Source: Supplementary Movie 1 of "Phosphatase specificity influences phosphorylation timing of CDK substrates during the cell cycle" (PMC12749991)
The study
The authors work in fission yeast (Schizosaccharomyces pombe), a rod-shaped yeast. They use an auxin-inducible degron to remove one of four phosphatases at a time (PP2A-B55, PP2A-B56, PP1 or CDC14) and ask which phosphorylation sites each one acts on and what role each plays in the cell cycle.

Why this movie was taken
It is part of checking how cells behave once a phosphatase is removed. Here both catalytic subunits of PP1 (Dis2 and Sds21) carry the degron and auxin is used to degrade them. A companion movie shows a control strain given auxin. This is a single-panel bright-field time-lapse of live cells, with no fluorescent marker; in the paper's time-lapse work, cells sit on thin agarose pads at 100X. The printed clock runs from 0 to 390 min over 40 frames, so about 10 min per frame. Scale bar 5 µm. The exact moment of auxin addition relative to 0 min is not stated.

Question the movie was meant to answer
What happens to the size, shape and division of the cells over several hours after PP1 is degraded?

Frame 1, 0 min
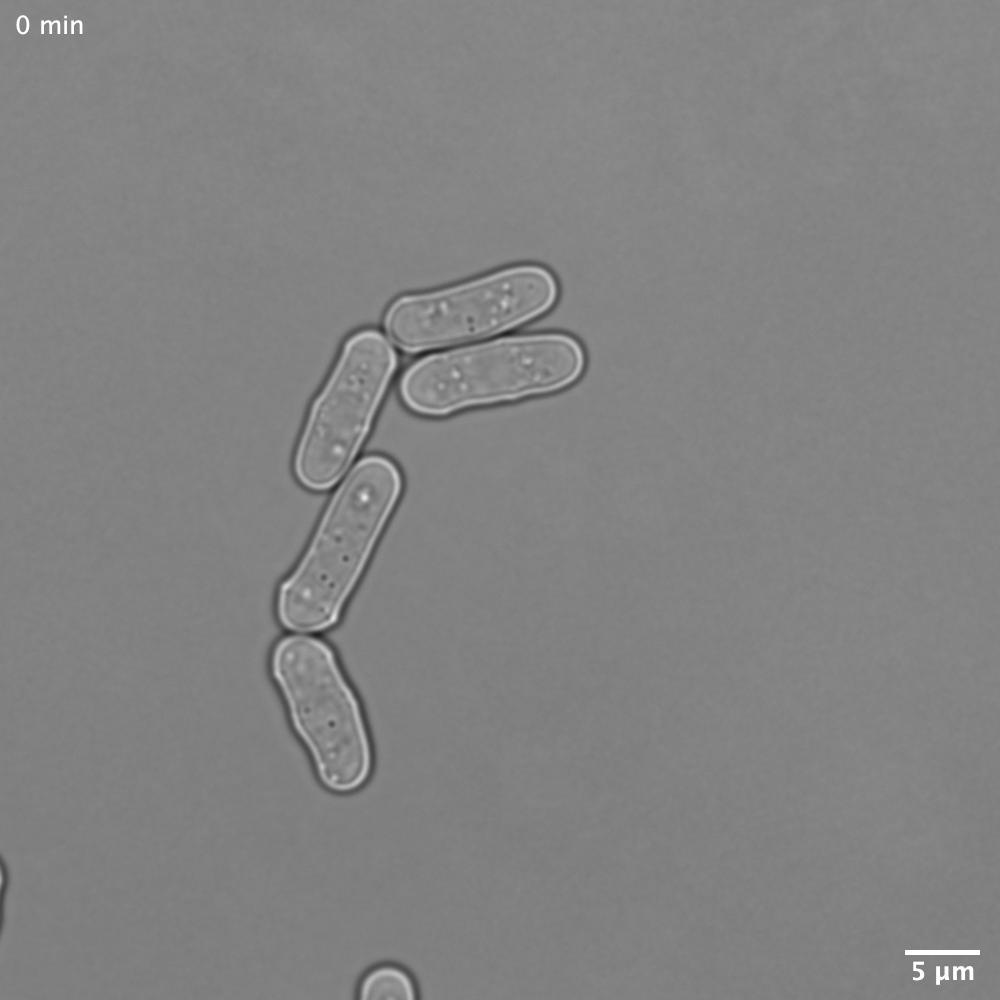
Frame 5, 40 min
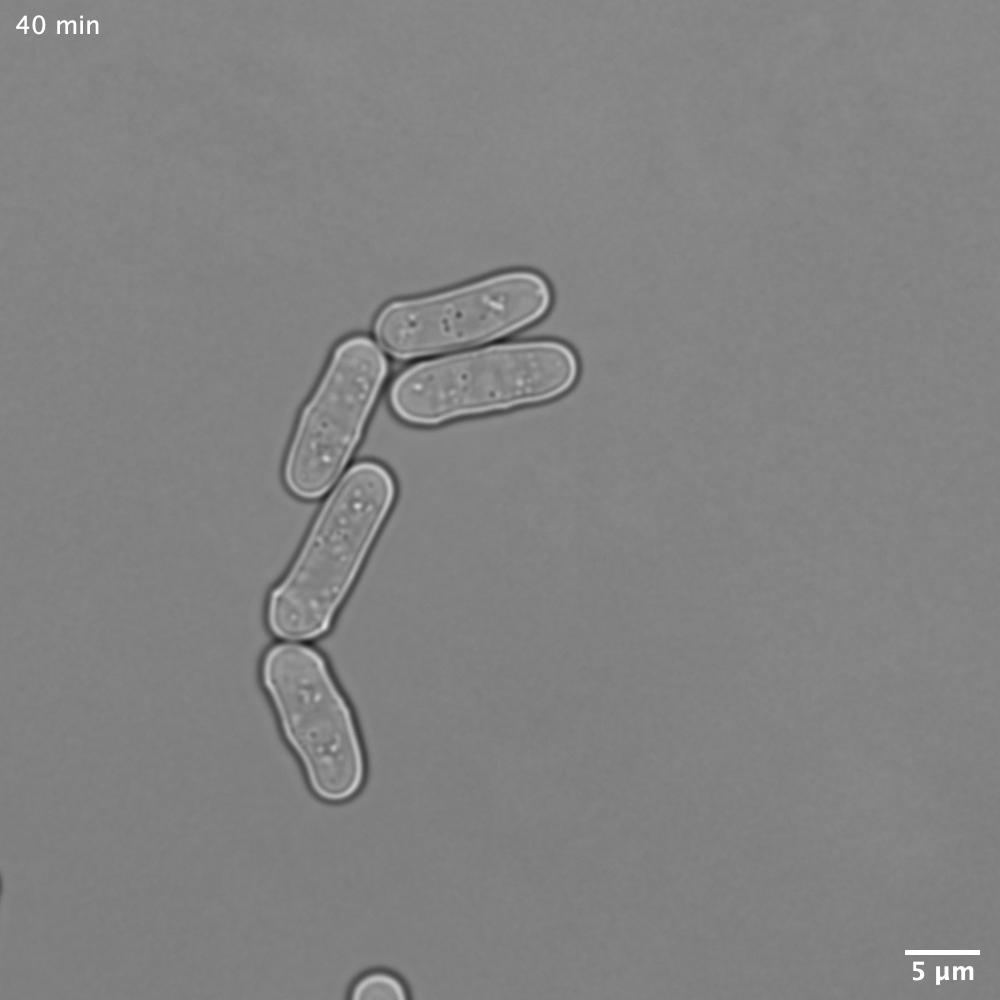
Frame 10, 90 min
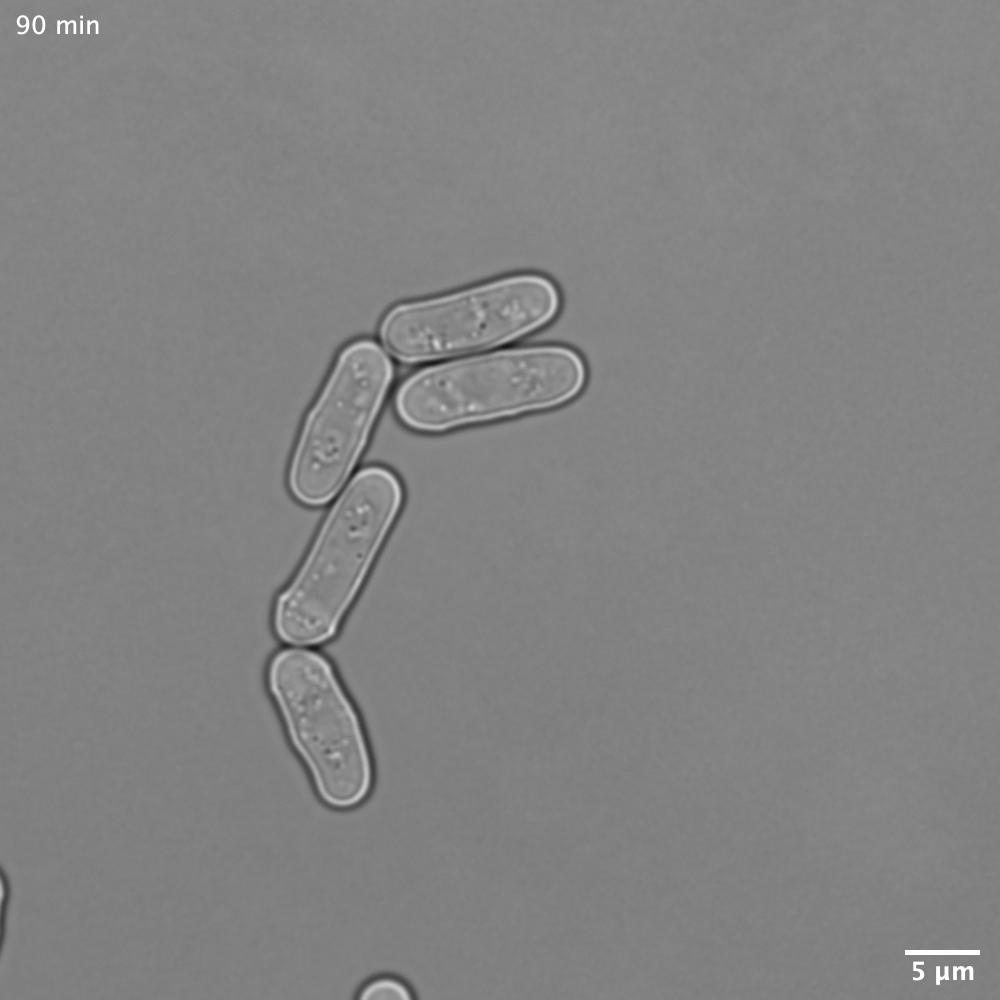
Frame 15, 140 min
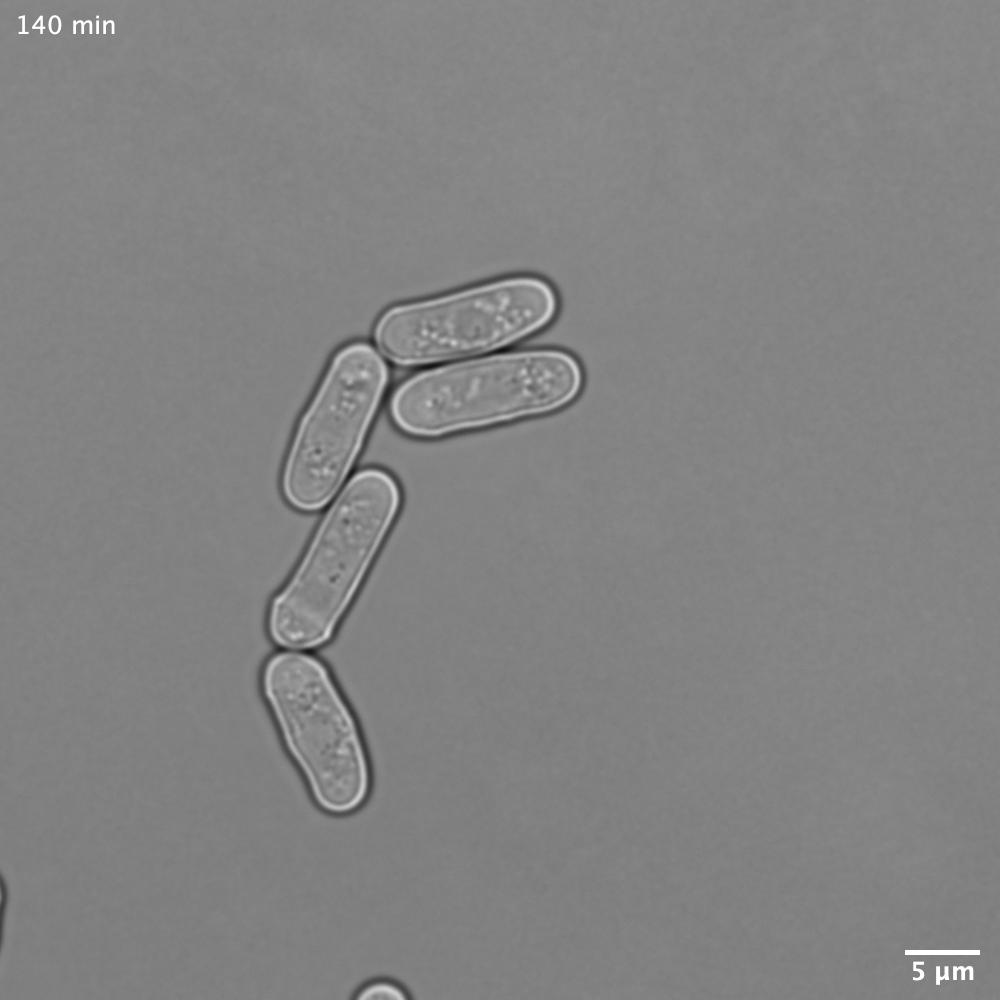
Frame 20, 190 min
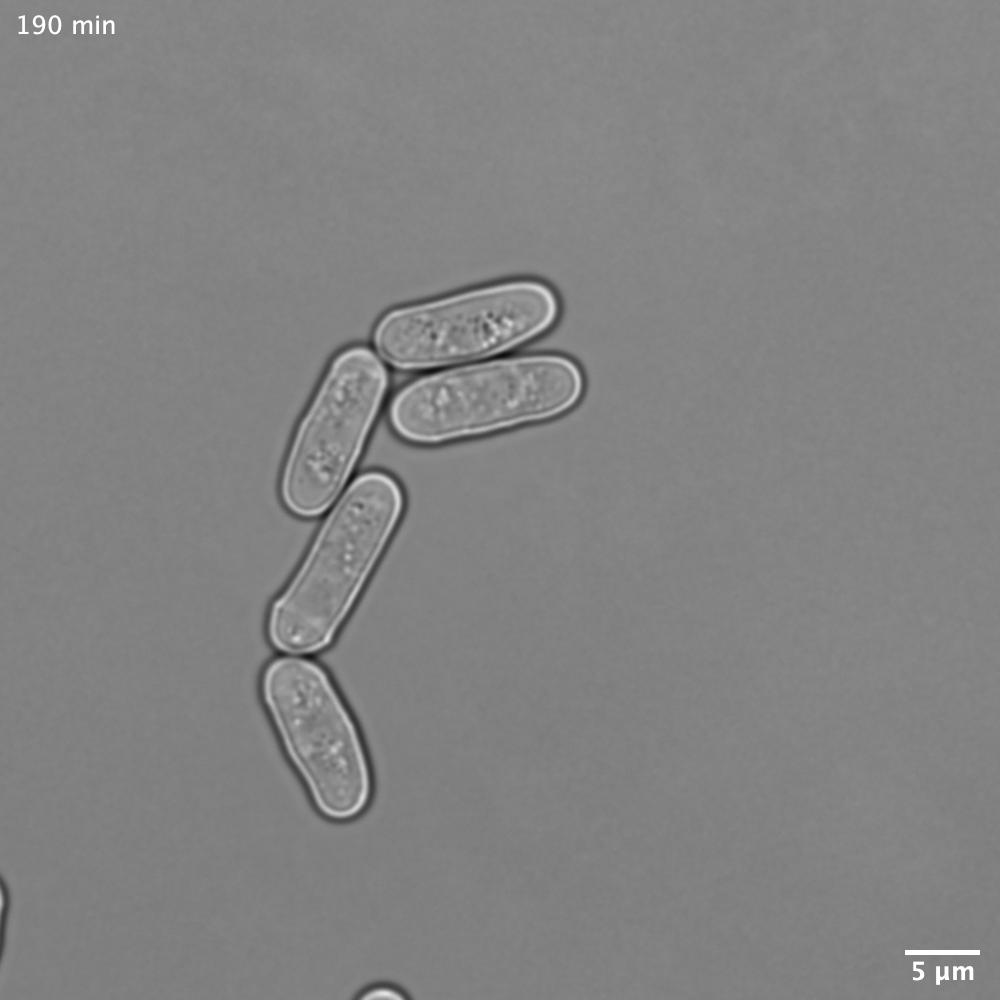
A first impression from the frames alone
Tip elongation nearly stops while all cells slowly widen. Seen: earlier measurements give 0.4-0.8 µm gain in length but 0.3-0.7 µm gain in width over 390 min, and the axes of the upper pair move apart from about 4.4 to about 5.05 µm. No tip bends, branches or bulges. Established: wild-type fission yeast elongate at their tips at constant width, and a pure division block normally gives long cells. Inference: PP1 loss removes the tip focus of growth as well as blocking division, through disturbed Cdc42, actin or exocytosis, or through a side wall that yields to turgor. The background states neither outcome.

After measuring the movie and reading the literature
Yeast without PP1 stop lengthening but widen
In one movie of fission yeast that have lost the phosphatase PP1, five of five cells almost stopped getting longer but became about 11-20% wider over five to six and a half hours, while four of four tracked control cells lengthened at steady width.

What could not be tested comes first. There is one PP1-degraded movie with five complete cells, no height or wall label, and no marker for mitosis, Cdc42 or actin. The claim is therefore about five cells, and the cause is open.

Fission yeast normally lengthen at their tips and hold their width. In the PP1-degraded movie, 5 of 5 cells widened at three separate optical features: edge width rose by 0.40-0.76 µm, or 11-20%, with cell 4 counted only to frame 30, while length rose by 4-6%. Elongation was 0.0023-0.0030 µm/min, against 0.062-0.068 in 4 of 4 tracked control cells, which kept their width. The control population did not widen over 390 min.

Halo contrast rises, so optics could inflate widths. The axes of the upper pair moved 0.78 µm apart, which optics cannot do, but this covers only 2 of 5 cells. In cell 4, the distance from a division scar to the far tip rose by about 0.5 µm and to the near tip by under 0.1 µm, both about 4%. That supports real extension, but it does not separate spread expansion from slow growth at the far tip. Similar absolute gains in length and width also leave room for an optical share.

Other results complicate the picture. Cells 1 and 2 largely plateau after about 220 min. Cell 4 suddenly shrinks in frames 31-34 and partly recovers, perhaps a turgor or water loss. Widening is uneven, and outlines became more regular in only 2 of 5 cells.

My best explanation, at about 0.5, is that tip growth stops while the surface expands slowly by yielding or dispersed deposition. Girth gains 2-4 times more than length in relative terms, as expected for a yielding cylinder; this is inference. Metaphase arrest, reported in the paper, is the main rival. All five cells are near-static early, but auxin timing is unknown.

The paper reports the elongation stop and links it to polarity, with Tea4 and Wsp1 sites as PP1 substrates. I found no mention or plot of widening in the passages searched or in Fig. 1, Fig. 6 and Supplementary Figs 2-3.

The nearest paper I opened, on Orb6 inhibition, shows the same combination of halted elongation and increased width. What remains new is a PP1 case, seen in one movie. Two older PP1 polarity papers could not be read and may already describe it. PP1 depletion in G2-arrested cells with a wall stain and z-stacks would decide.

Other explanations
1. Metaphase arrest stops elongation and widening is a late result, about 0.2. FOR: paper reports the arrest; volume growth slows in mitosis. AGAINST: 5 of 5 cells are near-static in the first 50 min at different lengths. Not decided: auxin time unknown and no mitotic marker; G2-arrested PP1-depleted cells would be needed.
2. Flattening under a drying pad, about 0.12. FOR: height not measured. AGAINST: control width steady for 390 min, though on possibly another pad.
3. Outward wall thickening, about 0.1. FOR: brighter outline. AGAINST: the inner bright ridge moves outward too; no wall stain.
4. Focus or contrast drift as main cause, about 0.05. FOR: contrast rises. AGAINST: axis separation of 0.78 µm in one pair, far-segment gain of 0.5 µm in cell 4. A partial contribution to widths of cells 3-5 is not excluded.

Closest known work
Nearest, passages opened: PMC6367570, Orb6 kinase inhibition. Same: polarised elongation stops, width increases (measured after 5 h), and widening does not compensate in volume. Differs: kinase, not PP1; cell-separation defects rather than metaphase arrest. Left as new: widening in PP1-depleted cells, 5 of 5 in one movie.
PMC6080602 (opened): scd1-deficient cells lacking microtubules, Tea1, Tea4 or Pom1 grow isotropic-like. Same: lost tip focus, Tea4 axis. Differs: growth continues, other genotype.
PMC11326927 (opened): Bgs1 depletion in dis2-deleted cells gives rounded cells without sorbitol. Differs: Sds21 present and Bgs1 lost.
PMC8221806 (opened): latrunculin A halts tip growth and density rises about 20% in 1 h; widening not in passages read.
PMC5106388 (opened): latrunculin stops elongation via Sty1; widening not in passages read.
PMC2791888 (opened): Dis2 and checkpoint silencing; no cell shape found.
PMC9340479 (opened): Slp1-depletion metaphase arrest; no widening in passages read.
Not readable: Kokkoris 2014 and Alvarez-Tabares 2007, the likeliest places for an earlier PP1 widening report.

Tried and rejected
Watershed along the bright ridge leaked into granules; areas discarded. Focus drift as main cause rejected by axis separation in one pair and the cell 4 far segment. Tip-contact centroid distances: cells 4-5 rise by about 0.5 µm but cells 3-4 fall by about 0.45 µm; the fall went against use of this measure as a growth test, and sliding is only inferred. Scar landmark in cell 4 run on request: both segments stretch about 4%, but near-tip gain is under 0.1 µm, so it does not separate spread expansion from far-tip growth; one corner detection (frame 15, one side) jumped and medians were used. Notch smoothing as a general rule was dropped: local width became more uniform in only 2 of 5 cells. Not run: height, wall stain, mitotic state, cut-off edge cells.

